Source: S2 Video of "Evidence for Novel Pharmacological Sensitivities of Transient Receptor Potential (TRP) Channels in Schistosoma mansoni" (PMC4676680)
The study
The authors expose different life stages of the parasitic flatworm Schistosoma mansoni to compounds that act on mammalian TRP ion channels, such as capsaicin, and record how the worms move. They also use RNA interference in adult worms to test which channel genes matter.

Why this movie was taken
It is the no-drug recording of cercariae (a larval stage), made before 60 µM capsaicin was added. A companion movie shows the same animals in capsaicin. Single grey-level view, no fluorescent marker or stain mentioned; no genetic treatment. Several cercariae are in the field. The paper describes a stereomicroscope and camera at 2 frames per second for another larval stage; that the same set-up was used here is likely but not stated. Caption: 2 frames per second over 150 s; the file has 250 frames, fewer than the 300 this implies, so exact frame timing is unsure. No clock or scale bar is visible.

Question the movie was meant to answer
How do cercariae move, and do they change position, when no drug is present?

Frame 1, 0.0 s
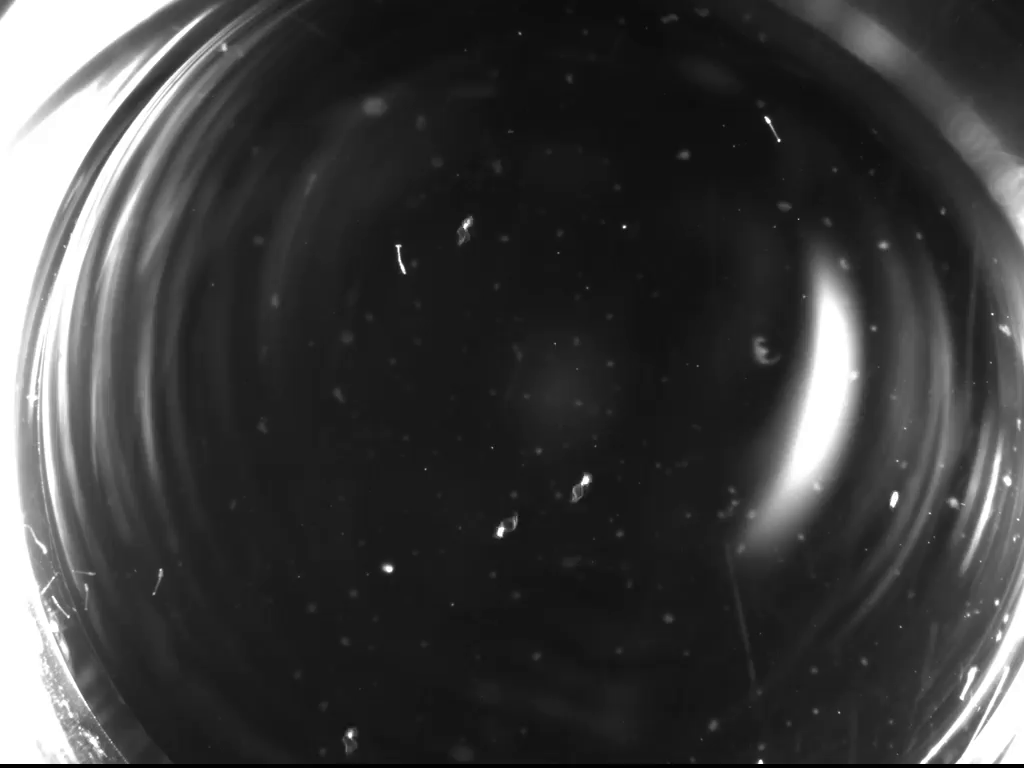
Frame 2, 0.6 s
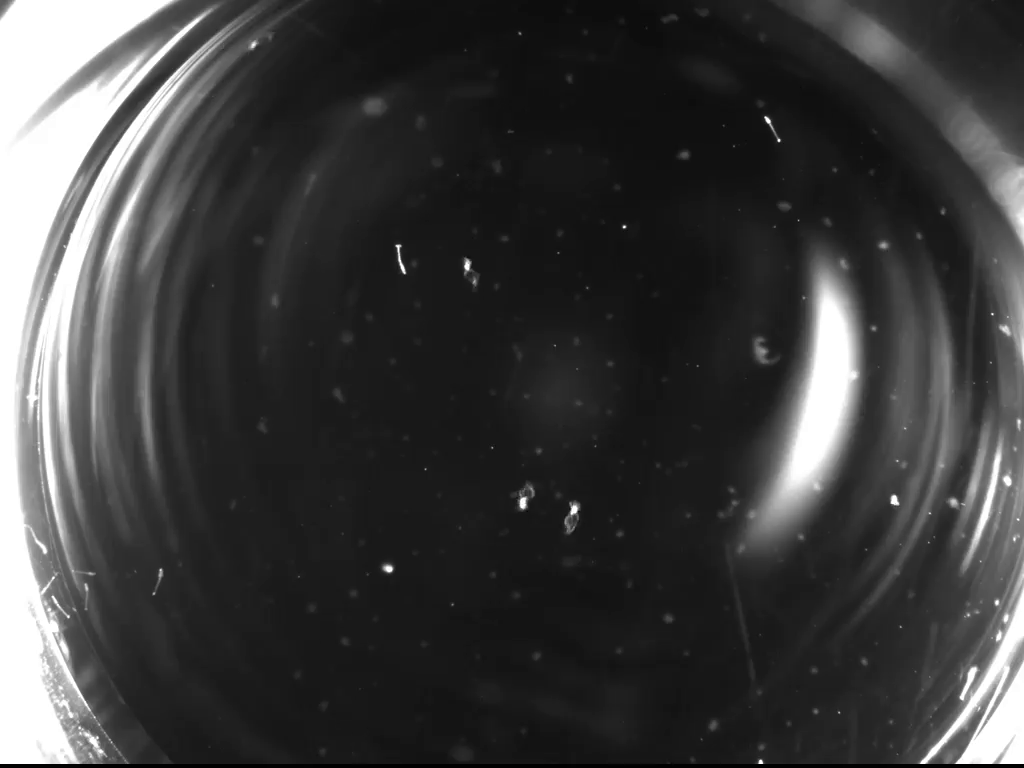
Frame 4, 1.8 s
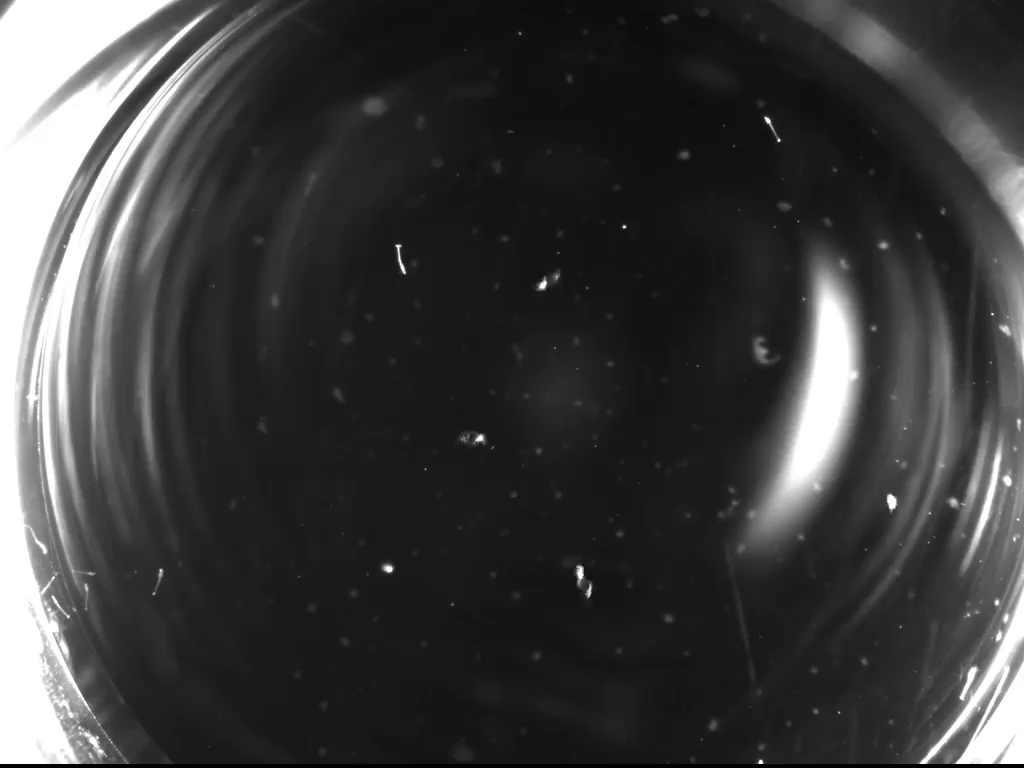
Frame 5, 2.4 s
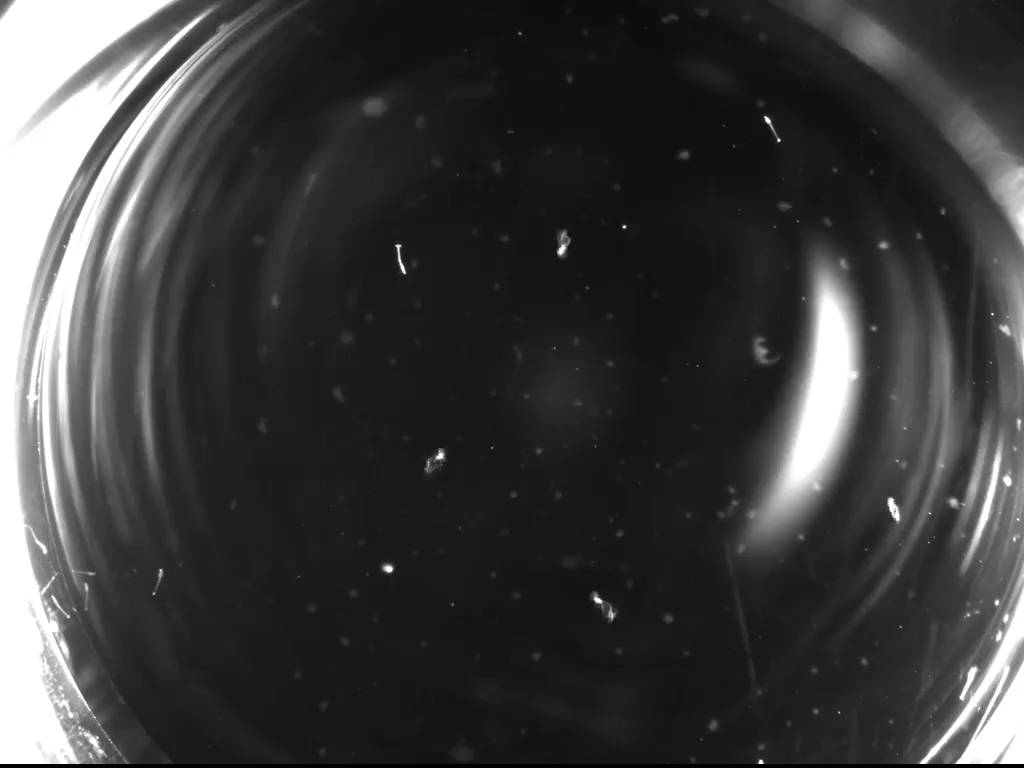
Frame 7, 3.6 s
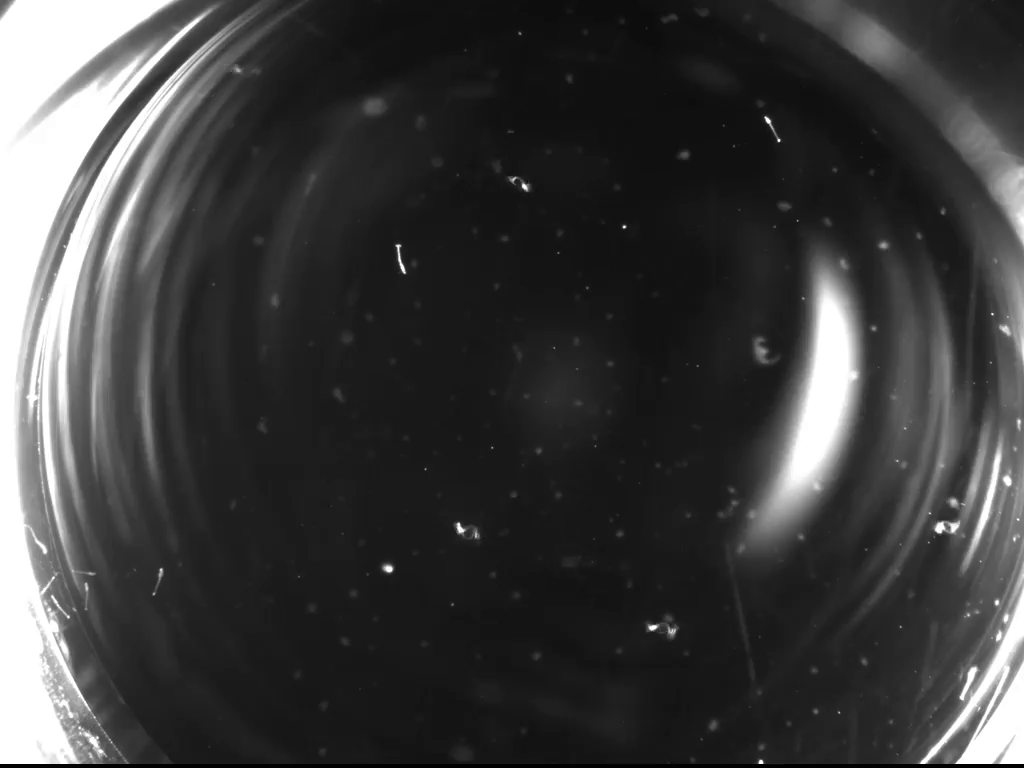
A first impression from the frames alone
Most undrugged cercariae circle anticlockwise, each around its own centre. Seen: larvae with different headings and circle centres mostly curve anticlockwise, often closing loops in about 4-5 s, while debris stays put. Known: circular swimming by S. mansoni cercariae in a dish is described (PMC2632657). The background does not predict a shared direction. Inference: separate centres argue against one dish-wide swirl and suggest body rotation coupled to drag at a surface, or a left-right asymmetry in tail drive. Few animals contribute and they are counted repeatedly, so the number of independent larvae is small.

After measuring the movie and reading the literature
Swimming schistosome larvae mostly circle left; one reversed
In one dish without drug, roughly six to eight repeatedly counted schistosome larvae swam mostly in anticlockwise circles around separate centres (41 of 51 tracks), but one followed larva switched to clockwise and back around pauses, so turning direction is not fixed in every animal.

What cannot be decided comes first. This is one dish with about six to eight larvae, counted repeatedly, with no depth information and one lamp position. Six of seven animals of one hand gives p=0.125, so a bias of the species, or even of this batch, is not shown. The image may be mirrored, so absolute handedness is unknown.

Within the movie the first reader's description holds. Cercariae swim tail-first, and circling by S. mansoni is already known (PMC2632657). The file lacks every sixth frame of a 2 fps recording. With that corrected, 41 of 51 moving tracks turn net anticlockwise, 3 clockwise and 7 neither; 91% of turning steps are anticlockwise, a slight overestimate because some clockwise arcs were missed. Loops take about 4-7 s. The sense is not aliasing, since the tail leads in single frames and the body axis turns with the path. It is not a swirl, since debris stays within 0.1 px in 9 of 9 patches.

The exception limits the interpretation. Larva A turned anticlockwise (+672 deg, frames 142-156), paused and hopped, turned clockwise without a contrary step (-1046 deg, 35 of 35, frames 170-206), paused and hopped again, and resumed anticlockwise for a short followed stretch (+161 deg, frames 219-224). An identity swap is possible at frame 205-206 but needs longer and more abrupt moves. A second larva made clockwise arcs of -272 and -291 deg; no change of hand is shown for it. Other runs were nearly straight.

A fixed asymmetry of tail drive is therefore unlikely as sole cause, at least in A. A changeable condition, such as nearness to floor or surface, side facing the surface, or posture, would fit, but this is inference. The one test made of posture came out against a simple version: anticlockwise silhouettes are slightly skewed, yet the clockwise bout is not their mirror image. Whether hand is generally reset at pauses was not counted. Chance in a small sample remains a serious rival.

The capsaicin movie is no repeat, as larvae there do not swim about. The source passages read and Fig 1 report nothing on cercarial paths; the other figures, not opened, concern adults, RNAi or sequence by their legends. The nearest papers describe circling and direction change without signed turning in the passages read. I rate it a modest new detail of a known behaviour. Scoring each bout's hand in many larvae, with depth, would decide it.

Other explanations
1. Fixed left-right asymmetry of tail drive, or a fixed rotation hand always at one surface, as sole cause. For: 91% of steps of one sign. Against: animal A circles both ways. About 10%. A fixed rotation hand with a switch between floor and surface belongs to the best explanation.
2. Chance: larvae pick a hand at random and few were sampled. For: 6 of 7 gives p=0.125. Against: many bouts are anticlockwise, but these are repeated measures. About 30%.
3. Dish-wide swirl. Against: 9 of 9 debris patches static to 0.1 px; opposite hands in overlapping regions. Below 2%.
4. Aliasing or dropped frames. Against: single-frame body orientation gives the same sense. Below 2%.
5. Steering by lamp. Untestable here; separate closed loops argue weakly against. About 5%.
6. Identity swap behind A's reversal. The weakest link is frame 205 to 206, across a missing frame with another swimmer nearby. By position A moves about 47 px, from (535,447) to (530,494), while the other continues its anticlockwise curve to (622,420); a swap needs about twice those distances and an abrupt turn. Frames 156-170 show no such exchange. About 10%. Even a swap leaves a real clockwise bout of -1046 deg.
Absolute handedness is unknown, since the image may be mirrored.

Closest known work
Nearest, opened in part: PMC2632657, S. mansoni cercariae in a petri dish. It defines 'circular line' swimming as tail-first movement in a definite circle of measurable diameter, plus straight-line, spin and corkscrew. Same: circling and straight modes, tail-first. Left as new: signed turn direction (41 of 51 tracks anticlockwise) and a reversal in 1 animal; no hit for 'clockwise' there.
PMC9495596 (passages opened): tracked S. mansoni cercariae; active and passive states, angular SD, stopping and spinning followed by direction change. No signed turning in the passages read.
PMC4438609 (abstract only): bacteria near surfaces circle clockwise or anticlockwise depending on surface properties; a physical analogue.
PMC4890892 (searched): tail electrical activity in marine cercariae; no match for circling or rotation.
Work on cercarial swimming mechanics outside the open collection may exist; my searches did not find it.

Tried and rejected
Three early tracking passes broke at multiples of five frames, which led to finding the dropped frames; their turn counts are superseded by a check. Steps and tracks were not treated as independent. Body bend as the cause was tested with aligned silhouettes: a small skew in anticlockwise groups, but the clockwise bout was not mirrored, so this test does not support posture as the cause. No link between turning rate and speed (rho -0.08, p 0.58). Dish flow rejected. Depth could not be measured. A systematic before-and-after-pause count was not run. Following X into a later anticlockwise bout was not secure and is not claimed. X's first arc has 2 of 8 contrary steps; an earlier pass with less accurate hand-read start points gave -276 deg.

